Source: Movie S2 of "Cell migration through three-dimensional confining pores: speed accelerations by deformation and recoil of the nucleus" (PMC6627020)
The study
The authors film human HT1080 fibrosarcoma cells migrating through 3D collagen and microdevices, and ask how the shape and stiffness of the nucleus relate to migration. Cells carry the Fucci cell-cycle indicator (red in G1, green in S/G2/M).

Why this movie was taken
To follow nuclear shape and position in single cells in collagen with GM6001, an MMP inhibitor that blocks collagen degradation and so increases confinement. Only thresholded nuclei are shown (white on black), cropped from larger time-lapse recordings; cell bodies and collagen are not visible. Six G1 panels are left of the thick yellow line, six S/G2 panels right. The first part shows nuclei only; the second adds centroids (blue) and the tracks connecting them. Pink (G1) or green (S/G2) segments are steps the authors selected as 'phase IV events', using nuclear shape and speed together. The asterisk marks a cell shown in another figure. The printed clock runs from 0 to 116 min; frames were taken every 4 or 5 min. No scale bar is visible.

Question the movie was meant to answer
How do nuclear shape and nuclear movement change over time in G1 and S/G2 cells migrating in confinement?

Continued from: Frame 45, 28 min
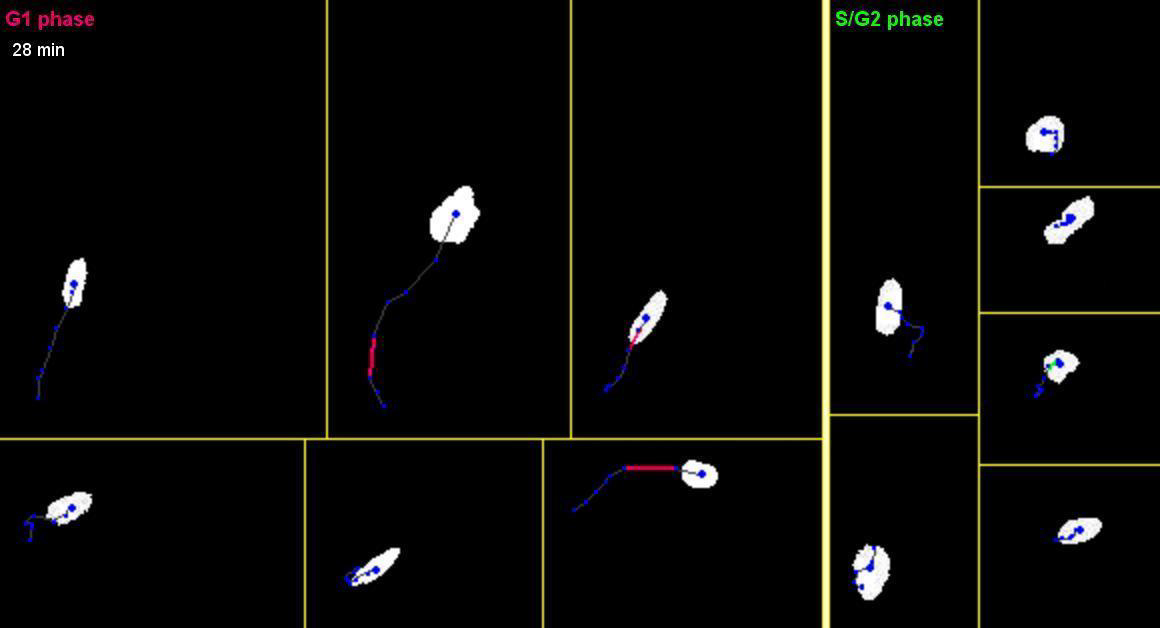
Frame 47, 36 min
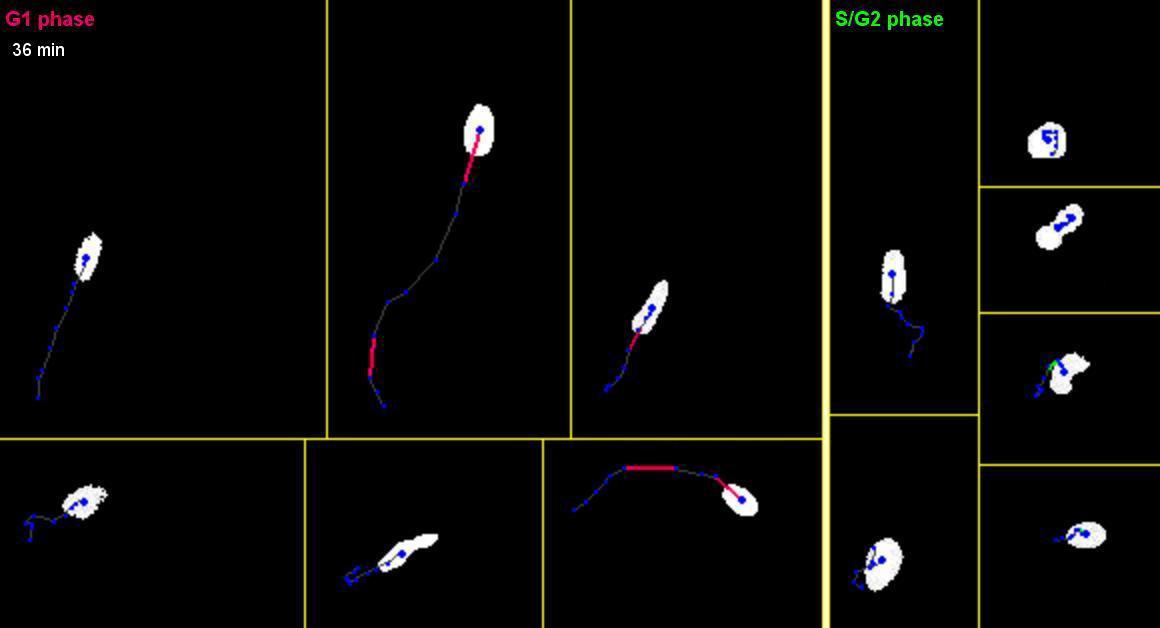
The tracks now support the idea that phase IV marks release after a squeeze. As the large G1 nucleus is pulled into a dumbbell at 32 min, its centre takes a shorter, unmarked step. The next step, when the rear lobe clears the neck and the nucleus becomes a smooth oval, is nearly twice as long and is marked. Part of that jump is probably the rear mass and lamina recoiling into the front lobe, added to any contractile push from behind.

The smallest G1 nucleus gets its second mark as it goes from a blunt point to an oval and its step more than doubles, so a deep neck is not required. The G1 nucleus extending a thin front tip advances without a mark, consistent with entry.

One S/G2 nucleus gains a mark at 28–32 min: an elongated oval shortens, yet its centre moves only about a tenth of a length, so a marked release need not carry the nucleus far. Another elongated S/G2 nucleus advances over half a length unmarked. The waisted nucleus's track stays folded on itself, and the one marked earlier bends into a hook and its centroid turns aside, so its marked step did not lead to sustained advance.

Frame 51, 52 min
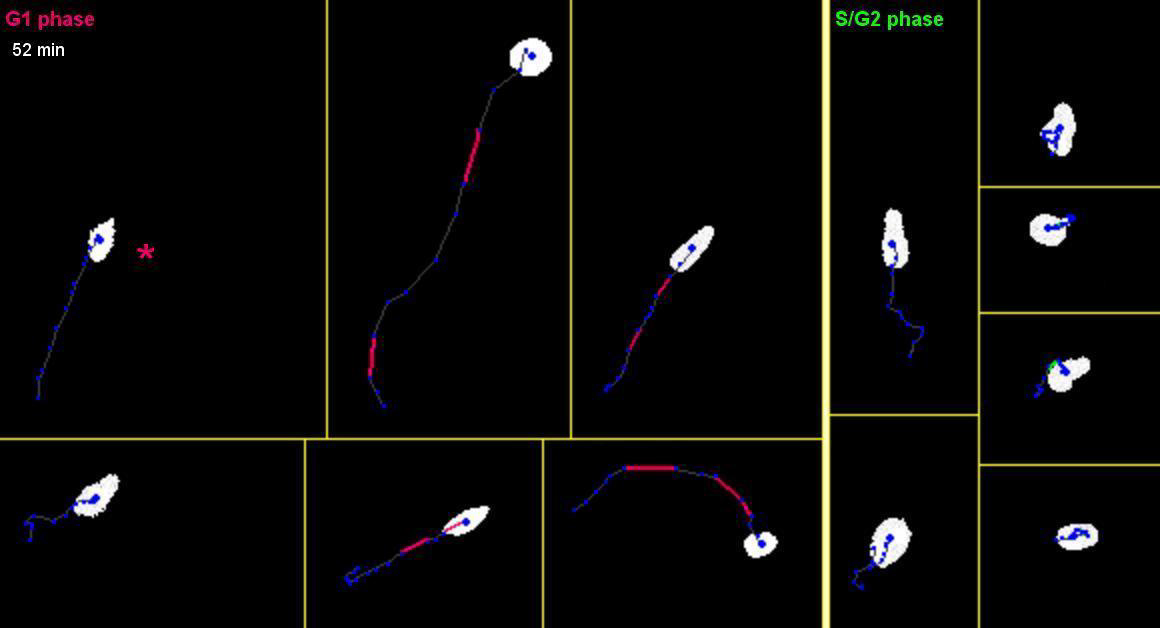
Phase IV steps fall where the nuclear bulk is released, though not always after full clearance. The G1 nucleus with the thin tip gets a mark as most of its mass passes ahead by 40 min with a small lobe still behind, correcting my stricter view that the rear must already be free. It then rounds, advances slowly as a new tip and waist form at 48 min, and earns a second mark once that waist disappears. Repeated squeezing thus gives alternating slow and fast steps, probably as stored lamina tension adds to contraction.

The slender G1 rod also gains a mark at 40–44 min, when its step doubles while it shortens only slightly. The smallest is marked once more as it rounds, then slows, while the large one rounds and slows without a mark.

In S/G2 I see no clear new mark, only a pale trace on the waisted nucleus at 36–40 min. Its centroid moves backward as its front stub is withdrawn, so that movement is retreat. The elongated one advances about half a length while tapering in front.

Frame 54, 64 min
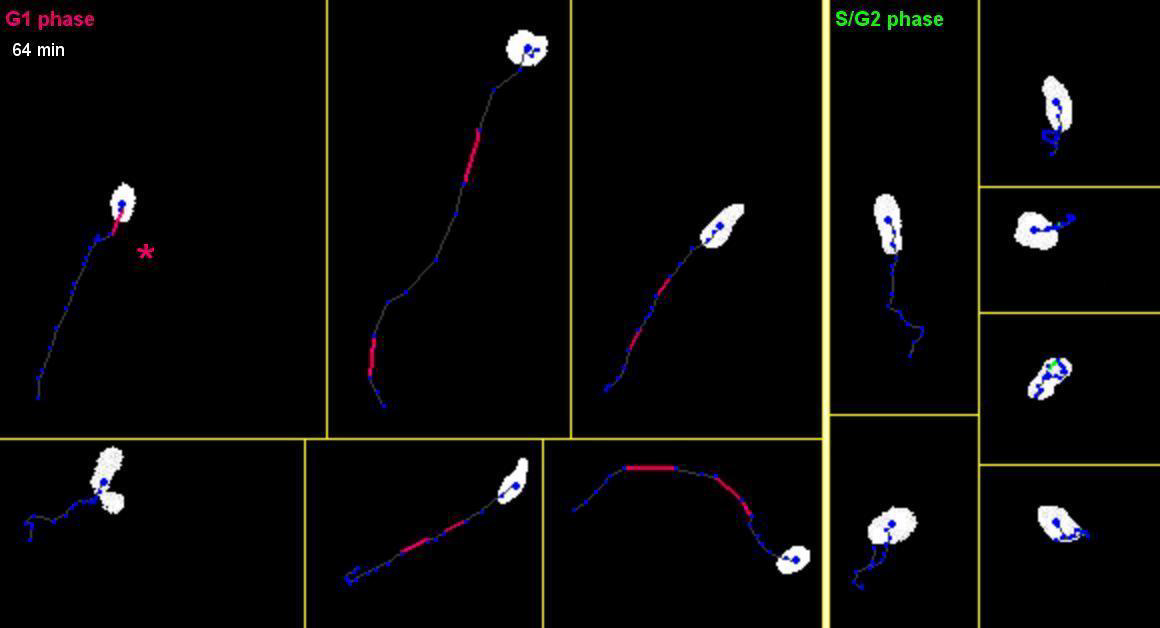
Nuclei can cover similar ground with or without a phase IV step, and the one new mark again coincides with the start of rounding. The asterisked G1 nucleus keeps its sharpened front with a short step to 56 min, makes a marked jump of over half a length by 60 min, then becomes a compact oval and almost stops. Its lamina probably relaxes as the tight spot is cleared, with contraction supplying the push. The G1 nucleus that had squeezed twice, now a narrow rod, advances more than a length in unmarked steps close to its marked ones, drawing out a bent tip by 64 min, so speed alone does not earn a mark.

Another G1 nucleus is slowed at a corner: its upward tip broadens while a second lobe swells from its base beyond a tight neck, and its centroid stalls after 60 min, as expected before release.

Three S/G2 nuclei advance about half a length or less, unmarked; the hooked one withdraws its lobe and stretches back over its earlier track, apparently a retreat. Another turns almost in place.

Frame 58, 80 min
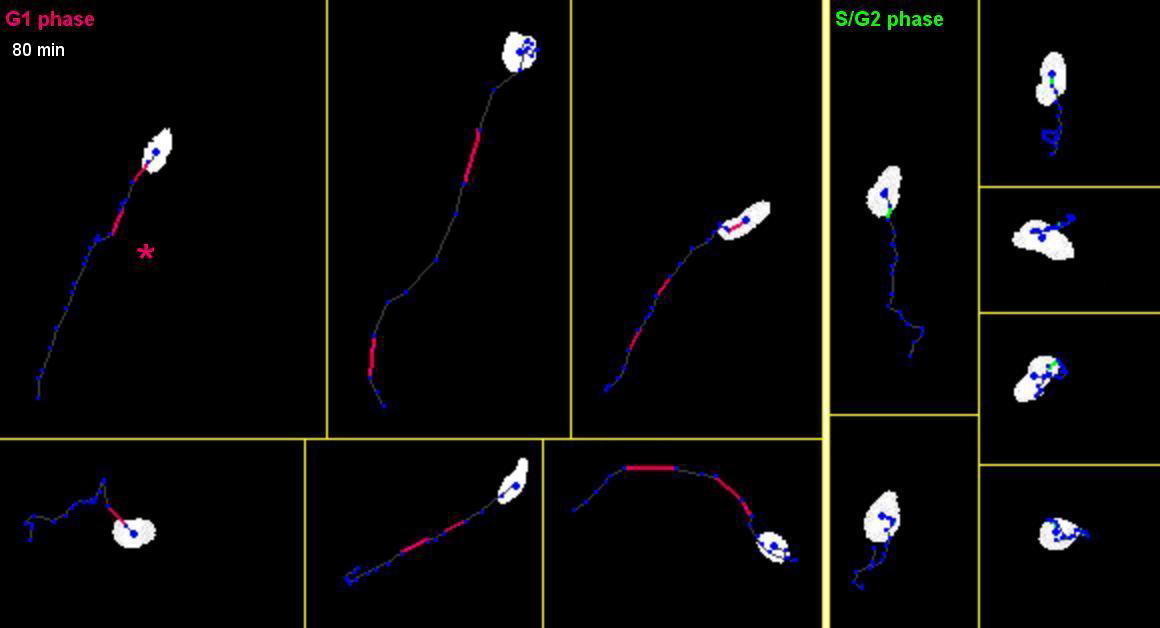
Marked steps during release now appear in both phases, and they overlap in length, though the longest are in G1. The G1 nucleus at the corner draws its upper part down to a thin tail by 68 min, then makes a long marked step of about half a length as it becomes a compact oval by 72 min, as predicted. The slender G1 nucleus hardly moves while a waist forms, then advances about a third of a length with a mark as it becomes a smooth rod at 80 min. The asterisked one stretches, shortens during a marked step of over half a length, then tapers again. Contraction and lamina recoil probably combine in these steps.

Three S/G2 nuclei also gain marks, one at 64–68 min while shortening, one while its trailing part contracts, and one at 76–80 min as it rounds up. The first moves almost a third of a length, as far for its size as the slender G1 nucleus; the other two move a fifth or less. Greater bulk or weaker net force could explain the shorter steps, but neither is measured. Other S/G2 nuclei reshape or turn nearly in place.

The smallest G1 nucleus, after its pause, backs up over half a length along its own route.

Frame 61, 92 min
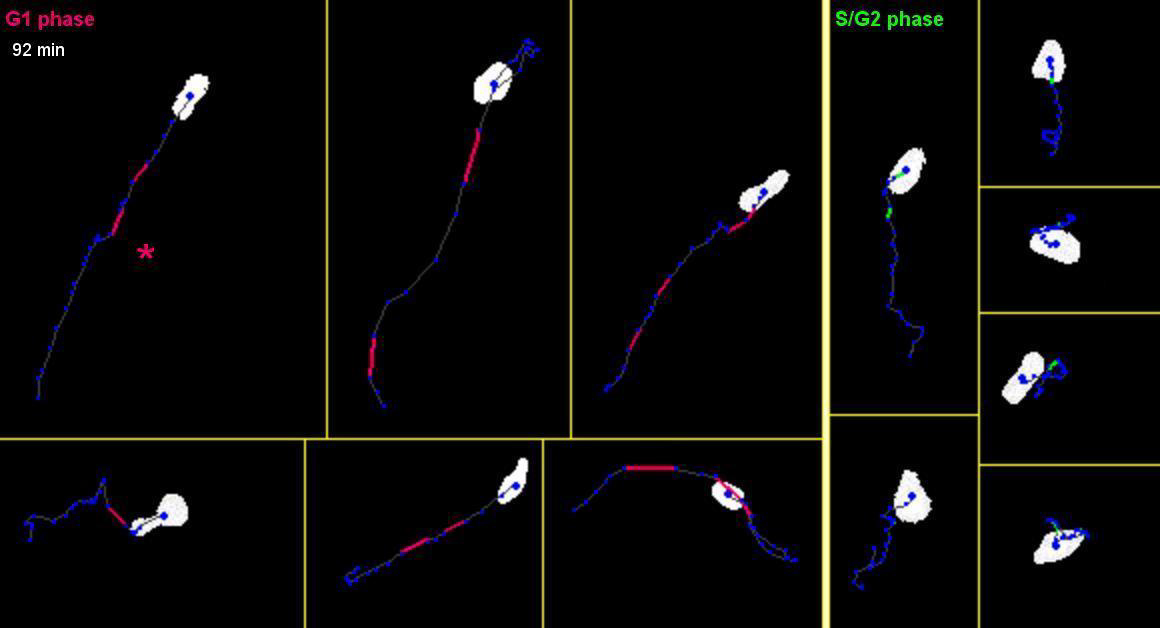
G1 nuclei travel readily through passages, but travel does not always carry them forward. The smallest covers about two lengths as an oval, going back over its own formerly marked path. The large one likewise retreats nearly a length. With proteolysis blocked, these retraced routes are probably pores that already let the nucleus pass, or were mechanically widened.

Another G1 nucleus barely moves until 88 min, then by 92 min most of its mass lies beyond a thin neck with a small tail behind. That long step is unmarked, so moving the bulk forward does not by itself define phase IV. The asterisked one covers over a length unmarked, shortening and then lengthening again, and the slender one narrows in front, probably re-entering a gap.

One S/G2 nucleus gains a second mark at 88–92 min as it shortens slightly, from a rod toward an oval, consistent with release, after about half a length of advance. Another moves slightly further while tapering, unmarked; the others mostly reshape.

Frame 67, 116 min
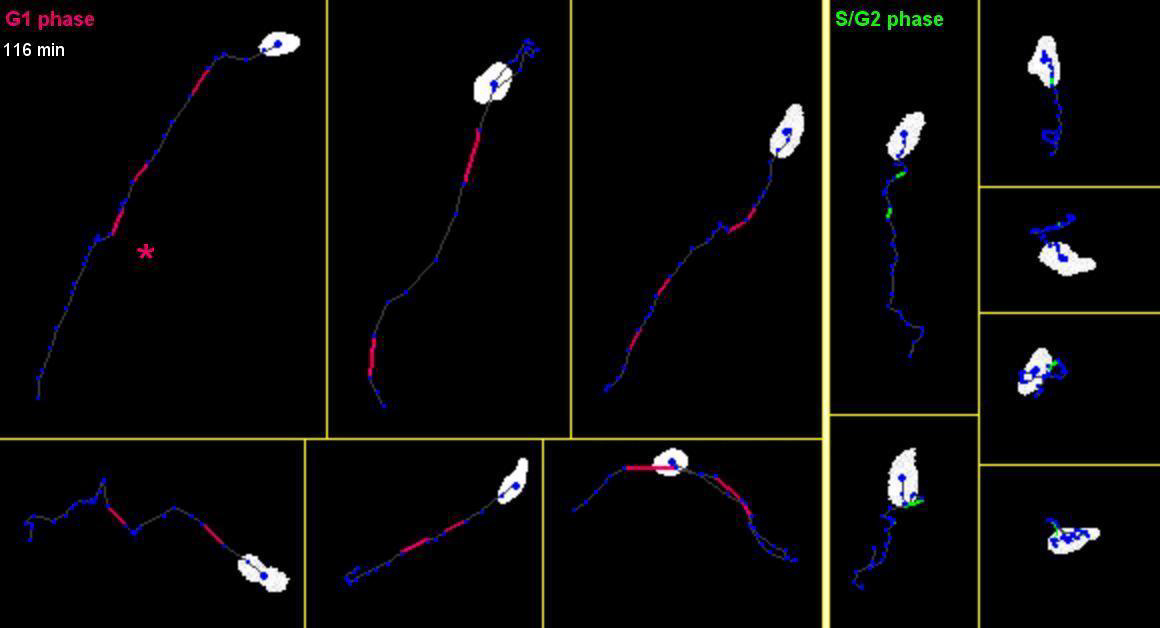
Two of the G1 nuclei still moving change course soon after a squeeze. The asterisked one shortens during a marked step, rounds up and slows by 104 min, then stretches on a new heading and travels nearly one and a half lengths, probably along another pore. The smallest goes on retracing its route for nearly two lengths to 100 min, after which its outline no longer changes, so its track has probably ended.

The G1 nucleus with the small tail is compact by 96 min, sends a lobe out sideways, and earns its mark between 104 and 108 min while still a slender rod. It shortens only afterwards, so rounding can lag the fast step, suggesting that pushing or pulling, not just lamina recoil, drives it. A third loses its waist and advances about a length unmarked.

One S/G2 nucleus is marked while shifting back sideways, then stretches onward; phase IV need not mean forward progress. Another extends a narrow front tip while its bulk moves under half a length, and the others mostly reshape.

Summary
HT1080 nuclei, which are large, stiff cargo, are carried through collagen pores that the cells cannot widen by proteolysis. Nuclei squeeze in, pass or back out, then recover their shape. The force is probably actomyosin contraction plus recoil of the lamina and chromatin, but neither is visible here. In hydrogel channels, nuclei are pulled from the front and, in tight confinement, also pushed from behind, and they deform reversibly (PMC11338266).

One large G1 nucleus shows the full cycle: a nub at 28 min, a dumbbell at 32, a smooth oval at 36, and rounding with slowing by 52. Another G1 nucleus repeats the cycle between 36 and 60 min, and a third turns a corner between 60 and 72. Other G1 nuclei travel far as rods or ovals without a visible waist. Two G1 nuclei retrace their paths, from about 72 and 76 min.

S/G2 nuclei also reshape repeatedly, but less abruptly, and progress less. One emerges from a waist by 20 min but then gains little ground. One swells into a front lobe, then withdraws by 56 min. Another passes a waist between 60 and 76 min and covers the longest S/G2 path. Marked phase IV steps often accompany release, though rounding may lag.

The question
The movie answers this partly. Shape changes repeatedly in both phases, often within 4–8 min, and is only loosely coupled to movement. In several cases the centroid slows while a tip or waist forms and jumps as the nuclear bulk clears (28–36, 64–72 and 76–80 min), but two G1 nuclei take long steps at 88–92 min while still drawn out. Per 4 min, each G1 nucleus moves 0.2–0.5 of its length on average while its track lasts, and each S/G2 nucleus 0.08–0.16. Most G1 paths are persistent, while most S/G2 paths are short and crooked. Fifteen G1 steps and seven S/G2 steps are clearly marked; the S/G2 ones are mostly shorter. The nucleus becomes less elongated in 17 of these 22 steps, against about half of unmarked ones. The six cells per phase were selected, three G1 tracks end early (64, 92 and 100 min), and marks were chosen using shape and speed, so their association is partly built in. Pores, forces and stiffness are not shown.

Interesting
First, the smallest G1 nucleus returns along its own path from about 72 min, staying within a fifth of its length of the outward route, and the large one retreats too. Cells may reuse pores that already let the nucleus pass. Lasting mechanical widening is less certain: with ROCK inhibited, narrow collagen tracks widened around HT1080 cells but closed again after passage (PMC9110550). The retracing is clear; the cause is a guess. Imaging collagen by reflection before and after passage would test it.

Second, bulk often jumps only as the trailing part clears the neck (32–36 and 68–72 min). Rear contraction or elastic recoil could drive this. Nuclei leaving hydrogel channels took about 20 min to round (PMC11338266), whereas these become compact within 4–8 min, which may hint at active help, though cells and pores differ. I am moderately sure of the timing, less so of the mechanism, since mass flowing between lobes also shifts the centroid. Local myosin inhibition, laser ablation behind or ahead of the nucleus, and lamin A/C depletion could separate these.

Third, an S/G2 nucleus puts much of its mass into a lobe, then withdraws it (about 20–56 min). Entry may therefore be reversible, with cells testing a pore before committing. This is one clear case, although 3D tilt could contribute. Volumetric imaging in channels of graded width, comparing G1 with S/G2, could find the point of no return.

